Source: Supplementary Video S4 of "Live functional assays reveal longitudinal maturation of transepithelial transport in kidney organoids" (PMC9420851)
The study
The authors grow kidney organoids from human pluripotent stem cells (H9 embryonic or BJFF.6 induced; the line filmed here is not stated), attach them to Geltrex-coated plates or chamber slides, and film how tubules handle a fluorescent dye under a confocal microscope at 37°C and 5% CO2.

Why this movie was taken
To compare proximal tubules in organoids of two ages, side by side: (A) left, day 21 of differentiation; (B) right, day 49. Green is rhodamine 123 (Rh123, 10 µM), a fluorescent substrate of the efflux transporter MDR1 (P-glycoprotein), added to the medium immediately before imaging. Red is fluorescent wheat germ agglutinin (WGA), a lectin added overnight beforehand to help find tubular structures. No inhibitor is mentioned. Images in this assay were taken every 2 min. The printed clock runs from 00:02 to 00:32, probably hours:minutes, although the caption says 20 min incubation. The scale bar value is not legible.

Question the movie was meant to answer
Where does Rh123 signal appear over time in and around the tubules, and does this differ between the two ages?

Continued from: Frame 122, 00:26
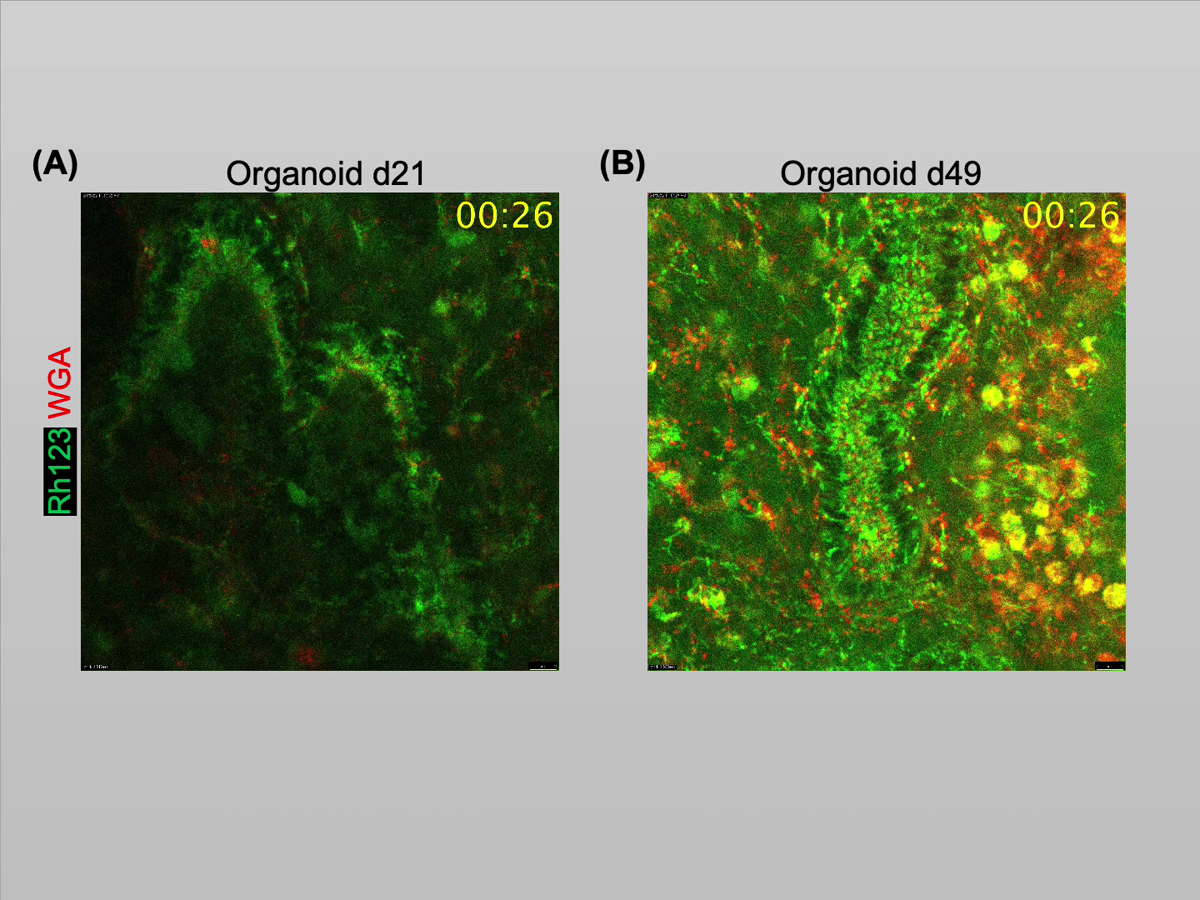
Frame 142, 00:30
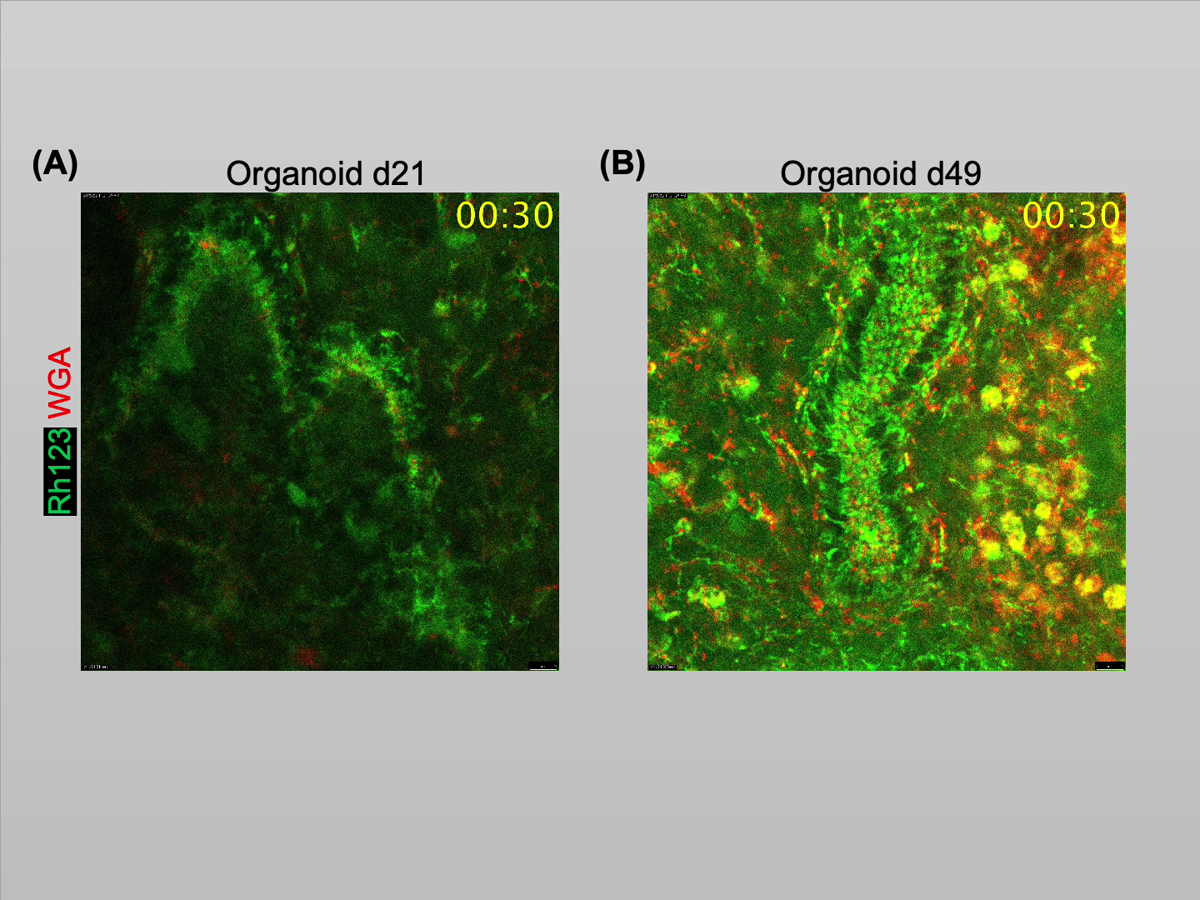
The epithelium at both ages is still loading Rh123, now mainly into layers that already hold dye. The day-49 core gains just under a tenth along its whole length, its spots crowding into a nearly continuous band with a crisp edge against the dark nuclear gaps, while the round cells outside hardly change. The core stays grainy, and thread-like extensions run from it between the gaps, so dye-loaded mitochondria in apical cytoplasm probably contribute much of it. Denser spots alone do not distinguish a filled lumen from crowded cytoplasm.

At day 21 the cells gain slightly more than a tenth while their stroma is almost level, so their uptake has not slowed relative to the older tubule. Dye thickens the layer along the apical border of both folds and sharpens the outlines of the dark gaps behind it. The enclosed space also keeps brightening: in the smaller fold the even haze now slightly exceeds the stroma, and the compact profile between the folds is brighter still. The central signal at day 49 therefore differs in texture, dense and granular against a dim, even space at day 21, more than in how fast the epithelium fills.

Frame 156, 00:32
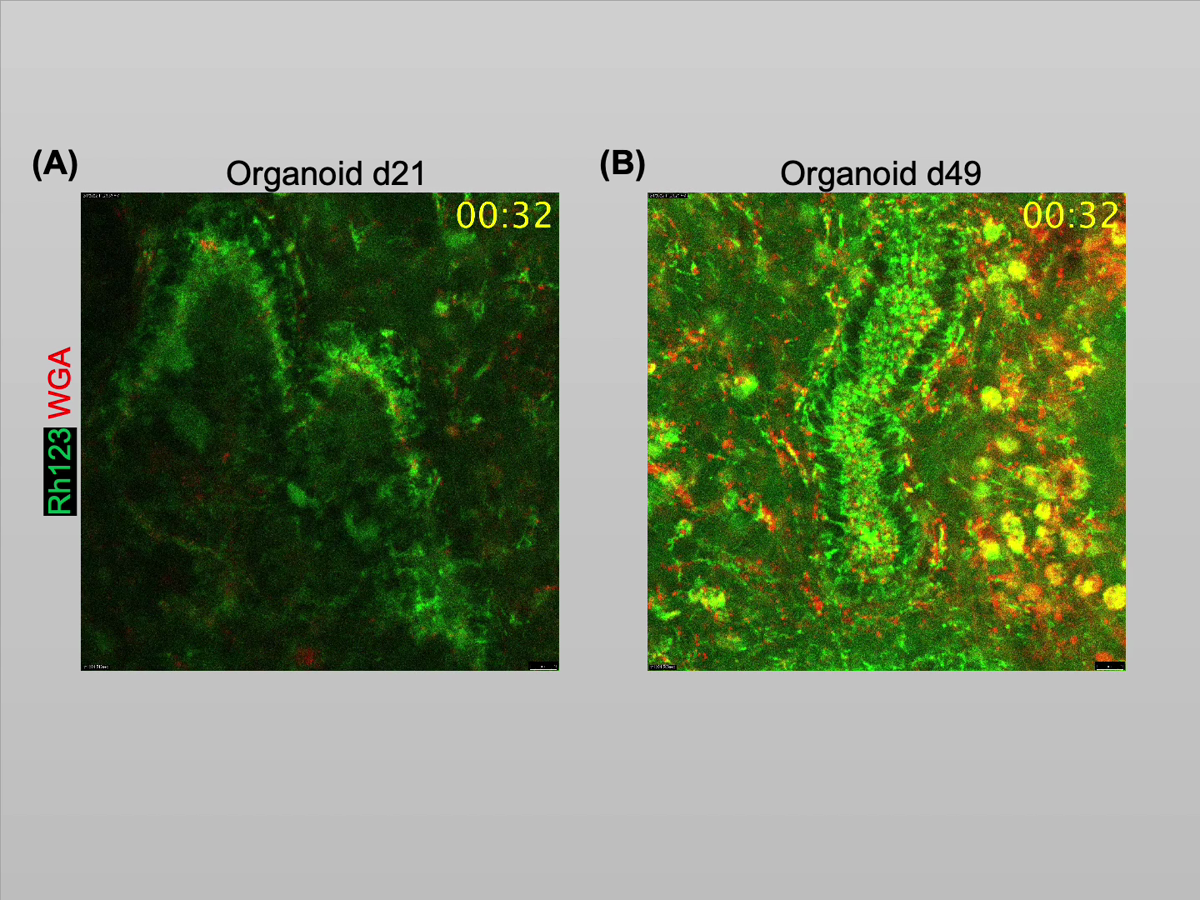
The tubules at both ages are still loading Rh123 in this last two-minute step, and neither has reached a plateau. The day-49 core brightens by about a twentieth along its whole length, and threads crossing the wall between dark nuclear gaps remain clear, while the round cells hardly change. The core stays granular and joined to these threads, which suits crowded apical mitochondria, though dye in a narrow lumen could be hidden among them.

The day-21 epithelium gains about as much, with Rh123 along the WGA border and around the dark gaps on its stromal side. The enclosed space stays dimmer than the cells but has become about as bright as the stroma.

By the end, both ages have concentrated the dye: the brightest day-21 layer is two to three times its stroma, the day-49 core a little under twice. Only the older tubule shows a bright central band, partly because its section contains no open space like that inside the day-21 folds. MDR1 export with maturation could contribute, as could more mitochondria, more basolateral uptake or a different section plane. An MDR1 inhibitor in matched tubules would be needed to separate them.

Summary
Kidney tubule cells face the stroma basally and a lumen apically. Rh123, a lipophilic cation, enters from the stroma by diffusion and carriers such as OCT2, is held by polarised mitochondria (PMC4932475), and can be pumped across the apical membrane by MDR1 (PMC3857058). At 00:02 the dye lay in the stroma and tubules at both ages held little. By 00:06 it had about doubled in the day-21 epithelium and nearly so in the day-49 core, and by 00:14 both were brighter than their stroma. Streaks, probably mitochondria, ran between dark gaps that are probably nuclei. Both then kept gaining until 00:32 while stroma and round cells nearly levelled off, so the gain was not simply following the surroundings. The day-49 core ended as a dense, granular band mixed with WGA puncta. The day-21 dye ended as a bright layer along the WGA border, with a dimmer, even haze inside that matched the stroma.

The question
The movie answers this partly. Rh123 moves from stroma (00:02) into cells (00:06) and is concentrated there at both ages (00:14 onward). The ages differ in pattern: a granular central band at day 49, an epithelial layer around a hazy space at day 21. They do not clearly differ in uptake; relative to stroma the day-21 cells end at least as bright. Whether the day-49 core is lumen or apical cytoplasm remains unresolved. In a companion movie, an MDR1-inhibited tubule still loads a bright ring of apical cytoplasm around a darker lumen, so strong granular signal does not by itself show MDR1 export. One field per age, unknown display scaling, different section planes and no inhibitor mean this movie cannot show MDR1 maturation.

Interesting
First, the day-21 haze rises evenly with the epithelium and reaches stromal brightness. It may be exported dye in a wide lumen, as an open day-35 lumen in a companion movie fills evenly, or out-of-focus light; confidence is low. Z-stacks with a lumen tracer, with and without an MDR1 inhibitor, would separate these.

Second, a compact spot amid WGA puncta at the blunt end of the day-49 core is brighter than its surroundings from 00:02 and nearly doubles by 00:06. It may be a small luminal pocket or a dye-loaded cell; confidence is low. An apical marker and a viability dye would test this.

Third, Rh123 threads cross the day-49 wall between regularly spaced dark gaps. They may be mitochondria along the apicobasal axis; I am moderately confident. A nuclear dye, a mitochondrial marker and an uncoupler such as FCCP would test this. An OCT2 inhibitor at both ages would show how much of the loading depends on basolateral uptake.

